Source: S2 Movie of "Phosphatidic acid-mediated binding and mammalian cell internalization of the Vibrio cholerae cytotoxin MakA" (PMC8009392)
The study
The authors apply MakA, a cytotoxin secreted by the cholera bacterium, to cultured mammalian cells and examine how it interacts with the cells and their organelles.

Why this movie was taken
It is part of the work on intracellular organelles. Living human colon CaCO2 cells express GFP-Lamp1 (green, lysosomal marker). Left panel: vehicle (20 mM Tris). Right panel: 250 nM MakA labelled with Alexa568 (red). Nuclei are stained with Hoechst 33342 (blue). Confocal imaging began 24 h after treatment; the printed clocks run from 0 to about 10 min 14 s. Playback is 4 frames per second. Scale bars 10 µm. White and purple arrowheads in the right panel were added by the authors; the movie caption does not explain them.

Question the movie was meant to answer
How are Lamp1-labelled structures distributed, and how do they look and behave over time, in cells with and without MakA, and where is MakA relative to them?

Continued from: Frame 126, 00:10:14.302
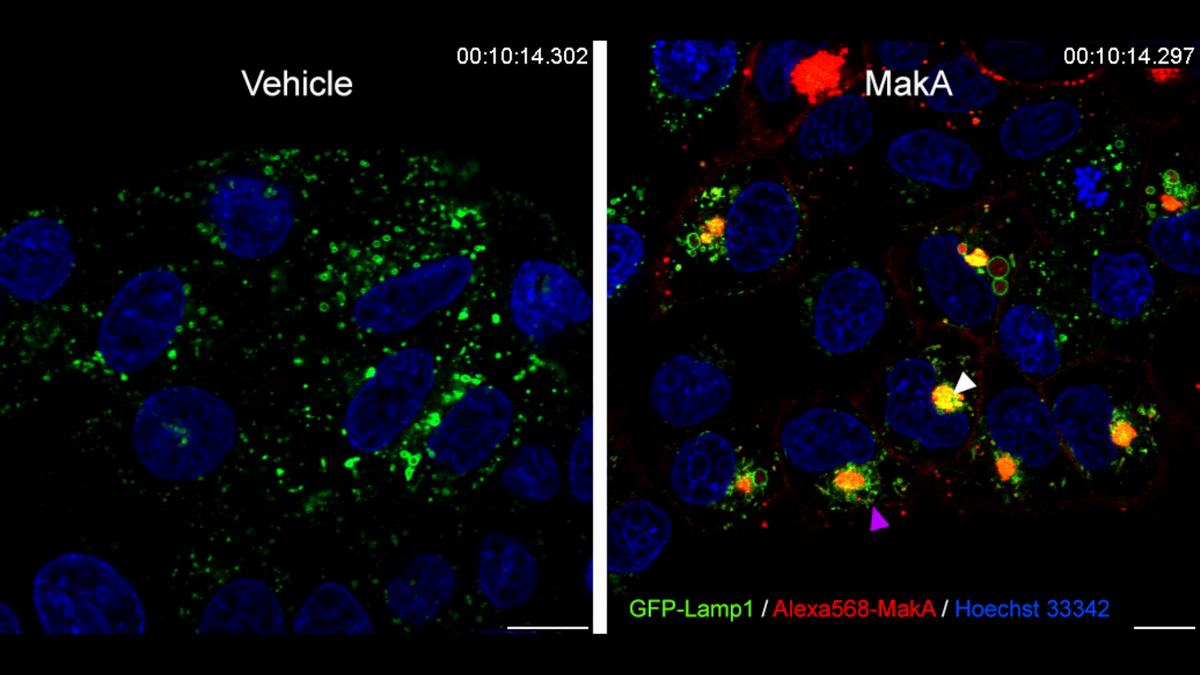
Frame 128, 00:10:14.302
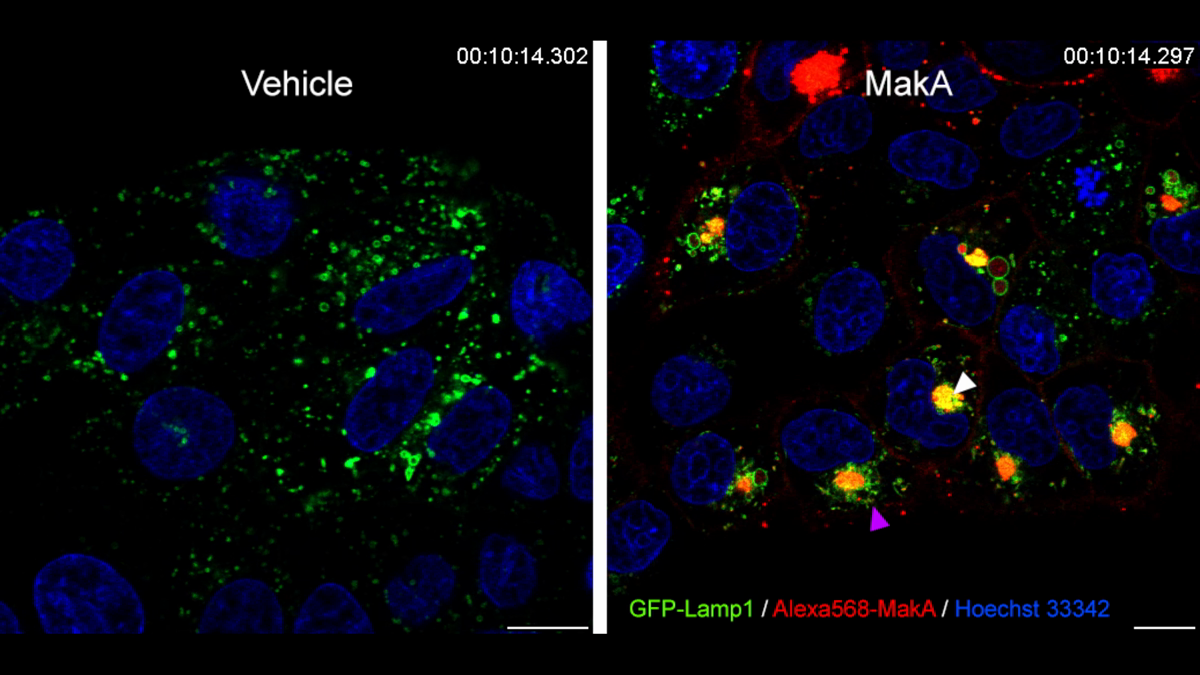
The cells have no new time to act here: both printed clocks stay at about 10:14 and every lysosome, toxin mass and nucleus is in the same place, so this is the last recorded moment held on screen. The stillness of the vehicle lysosomes is therefore not a pause in transport, since these organelles changed position in every real step of 13 to 27 seconds, and it adds nothing to the evidence that the MakA stores are stable.

The held view does show that MakA is not confined to Lamp1 compartments. In the edge cell, a few small toxin puncta near the cell border carry little or no visible Lamp1, while the juxtanuclear mass has Lamp1 rings packed beside it. The peripheral puncta could be toxin at the surface or in early endosomes that have not yet acquired Lamp1, but neither compartment is labelled.

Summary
Lysosomes and late endosomes, outlined by GFP-Lamp1, normally move, dock and separate. In vehicle cells they did so throughout the ten minutes, as dispersed puncta and small rings that regrouped at nearly every step of 13 to 27 seconds. A hub between two neighbouring nuclei lost about a third of its Lamp1 signal by 8:12 and regained most of it by 8:46, probably through traffic on converging microtubules, which are unlabelled.

In many cells treated with MakA 24 h earlier, the toxin already sat in one compact juxtanuclear mass at 0:00, overlapping Lamp1 or crowded by it, with enlarged Lamp1 rings holding MakA beside several masses. The masses held position to 10:14, without clear growth or clearance. Outside them, the Lamp1 pattern turned over almost as fast as in vehicle cells. One tubule in the edge cell reached about 13 µm by 0:40, lasted some five minutes and then shortened. In the central cell, two touching rings with unequal MakA evened out between 6:11 and 7:12 without merging, as if their contents had mixed. The system pairs a stable toxin store with active, communicating membranes. How it formed was not recorded.

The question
Partly answered. Vehicle Lamp1 structures are dispersed, with loose clusters and rings mostly under 1 µm, whereas in many MakA-treated cells they crowd around juxtanuclear toxin as rings up to 3.5 µm, loops and tubules (0:00, 2:41, 4:43). Elongated profiles also occur in vehicle cells. Lamp1 organelles rearrange in both conditions, while toxin masses stay put (0:00 against 10:14). MakA overlaps Lamp1 in masses, lies across the lumen of enlarged rings (0:00, 3:42, 7:12), and also occurs at cell borders and in puncta with little Lamp1. Whether some is also in the ring membrane, what builds the masses, and the onset remain unresolved. Sparse sampling and one optical section prevent most speed and fission measurements, and with one field per condition differences between treatments are untested.

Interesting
1. Two touching endolysosomes appear to share toxin: the smaller lost about half its MakA signal while the larger gained about twofold, and both kept separate outlines. The opposite changes are clear; partial, kiss-and-run-like fusion is the likeliest cause but no pore was seen. Known late endosomes and lysosomes can exchange content this way (PMC8186482). Test: faster volumetric imaging with photoactivated MakA or dextran in one ring.

2. Nuclei are indented where some masses press on them, most clearly at the white arrowhead, throughout. The mass may be stiff, or may occupy a pre-existing notch near the centrosome. The indentation is clear; its cause is a guess. Test: label centrosomes and lamin, follow nuclear shape from toxin addition, and photobleach the mass to see whether its toxin exchanges.

3. Responses differ between neighbours: several cells, including the mitotic one, lack a visible mass. That cell's chromosomes drew into a tighter group (spread about 2.6 to 2.1 µm), by gathering onto the plate or by rotation, so arrest is not shown. The variation is clear within this section; a mitotic link is very uncertain from one cell. Test: z-stacks, endogenous Lamp1 staining, cell-cycle reporters and surface-MakA measurements over longer imaging.

